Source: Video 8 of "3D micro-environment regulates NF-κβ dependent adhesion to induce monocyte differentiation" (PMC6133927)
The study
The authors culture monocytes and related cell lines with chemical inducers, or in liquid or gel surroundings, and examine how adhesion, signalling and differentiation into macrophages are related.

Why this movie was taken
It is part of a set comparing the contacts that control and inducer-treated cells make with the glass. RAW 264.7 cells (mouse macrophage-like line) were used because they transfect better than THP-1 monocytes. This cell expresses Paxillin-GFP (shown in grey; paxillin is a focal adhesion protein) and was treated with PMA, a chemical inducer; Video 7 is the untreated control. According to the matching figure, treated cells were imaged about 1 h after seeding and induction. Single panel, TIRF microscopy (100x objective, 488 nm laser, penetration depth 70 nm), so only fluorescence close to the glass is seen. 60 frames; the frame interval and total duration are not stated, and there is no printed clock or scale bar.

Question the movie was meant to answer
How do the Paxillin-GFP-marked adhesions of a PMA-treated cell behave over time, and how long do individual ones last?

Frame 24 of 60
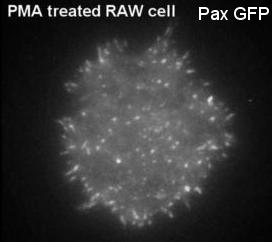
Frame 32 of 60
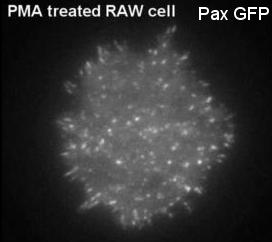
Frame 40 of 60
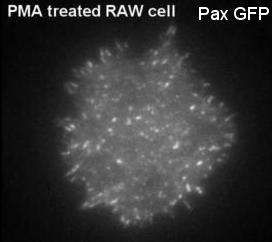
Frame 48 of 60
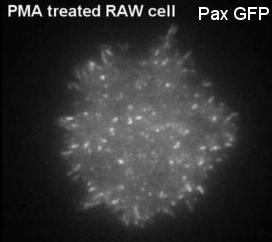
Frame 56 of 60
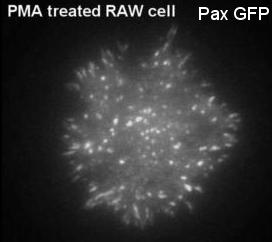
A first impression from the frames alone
One paxillin site loads and unloads repeatedly, perhaps at roughly regular intervals of about eight frames. Seen: a compact spot at a fixed site is bright near frames 25-28, 34-35, 43 and 48-53 and dim between, while nearby spots stay comparatively steady. The midpoints are about 7.5-8.5 frames apart. Established: paxillin exchanges with a cytosolic pool, and its retention depends on phosphorylation and tension. Inference: integrins may persist while a local kinase/phosphatase or tension cycle changes paxillin occupancy, which would make disappearance of the paxillin spot a poor measure of contact lifetime. Four peaks of unequal height and width cannot establish periodicity, and local membrane undulation remains possible.

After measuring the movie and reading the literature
One cell contact dims and brightens without rhythm
In one drug-treated mouse macrophage-like cell, a tiny contact with the glass roughly doubles its paxillin signal several times in the last 36 movie frames without fading out in between, but 47 of 121 contacts there show three or more such bursts, no rhythm was shown, and the paper's own figure already plots a stronger on-off contact in the untreated cell.

Two tests come first. The rhythm test came out against the claim, and the tests of mechanism cannot be run: one GFP channel cannot separate paxillin number from height, or show whether integrins stay.

Paxillin marks the places where a cell grips the glass. The first reader picked one dot near the upper-left edge of a PMA-treated macrophage-like cell and proposed that it loads and unloads about every eight frames.

The brightenings are real. After drift correction one spot of constant width stays within about a pixel and roughly doubles in amplitude at frames 25-28, 34-35, 43, 48-53 and 56. The other 120 contacts do not brighten together, except at frames 54-56, and the surrounding membrane signal stays level.

It does not unload between these bursts: in 36 of 36 frames from frame 25 it is above the off-contact level. Earlier, at frames 4, 5, 19 and 20, it does reach that level.

No rhythm is shown. Lag-8 autocorrelation gives p=0.79 over the movie and 0.08 in the reader's chosen window; 2 of 121 contacts pass at p<0.05. A planted cycle is found in over 90% of trials. The later intervals of 6-8 frames do look even, but the one before them is 17.

The dot is not alone. At least three bursts occur in 47 of 121 contacts in this cell, against 1 of 400 off-contact positions. Its twofold range is near the median of bright contacts, though its bursts are sharper than most.

The control cell shows the stronger version: 37 of 51 sites relight after going dark, against 37 of 121 with PMA. Each condition is one cell, so this is no test of PMA. The paper prints the behaviour: in Fig. 4j, labelled 1 to 60 min, a control site lights up about five times while a PMA site is continuous but uneven. The text speaks only of dwell time. Fig. S4c was unavailable.

The nearest opened work is on podosomes, which oscillate in actin and vinculin every 5-8 min in dendritic cells and in actin in macrophages. Without an actin channel, whether this dot is one is open.

The likeliest account, inferred, is irregular paxillin turnover at a persisting contact, with small height changes the main rival. The kinase or tension cycle is untested. What remains is a caution: 36 of 121 contacts stay lit yet burst three or more times, so one threshold can split a contact into several short lifetimes. Noise contributes to such splitting, and the authors' threshold is unknown.

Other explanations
1) Local height change in the 70 nm evanescent field, including podosome up-down movement: about 22%. For: podosome intensity oscillations are read as height. Against: the surround does not brighten (r=0.14), but motion smaller than the resolution limit would escape this.
2) True oscillator of about 8 frames: about 7%. For: published podosome periods average 5-8 min; Fig. 4j's axis implies about 1 min per frame (inference); p=0.08 in the selected window. Against: 2 of 121 contacts significant, p=0.79 over the whole movie, with a passed positive control; no actin core or ring imaged.
3) Focus, illumination or compression: about 3% for the main peaks. Against: common mode. For: shared brightening at frames 55-56.
4) A new contact formed at the same point each time: about 3% for frames 25-60 (signal 36 of 36 frames above off-contact level). Plausible before frame 25 and in the control, where 37 of 51 sites relight after dark.

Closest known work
Nearest in assay: PMC6133927 (source, opened), Fig. 4j control kymograph: repeated bursts of Paxillin-GFP at one RAW-cell site; differs in treatment and deeper darkening.
Nearest in phenomenon: PMC10202956 (opened): dendritic-cell podosomes, F-actin and vinculin intensities oscillate together, mean period 5-8 min; differs in cell, marker, proven podosome identity and proven rhythm.
PMC5802837 (opened): macrophage podosomes oscillate in F-actin intensity, LSP1-dependent, 20 s sampling for 10 min; no paxillin trace in the passages read.
PMC3136503 (opened in part): paxillin-EGFP TIRF, 1 frame/min, fibroblasts; assembly-stability-disassembly per adhesion, no recurrent cycles in the passages read.
PMC3206032 (opened in part): ventral waves carrying paxillin and integrin; travelling, unlike this fixed site.
PMC6639384 (abstract only): about 40% of focal-adhesion paxillin stable for over half an hour.
What is left as new: only that dots in one PMA-treated RAW cell can fluctuate in paxillin without reaching background between bursts.

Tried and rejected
Regular 8-frame clock. Common focus or exposure flicker as the main cause (part of frame 56 only). Shift to a different spot. Neighbour-coupled waves: no clear distance dependence, though one neighbour has r=0.46. My first noise figure (2.6) was a per-pixel sd; because spots are read as a 5x5 maximum I replaced it with a matched off-contact null, which withdraws the earlier '7x the noise' and 'never disappears' wording. An apparent match of whole-frame sharpness to the spot's peaks did not hold with the target excluded. Hysteresis counting gave the target only 3 cycles (25, 34, 43), since it does not dim enough before 48 to reset. Peak intervals (median 15 PMA vs 9 control) not used: PMA matches its surrogates (15). RIM movie not usable.

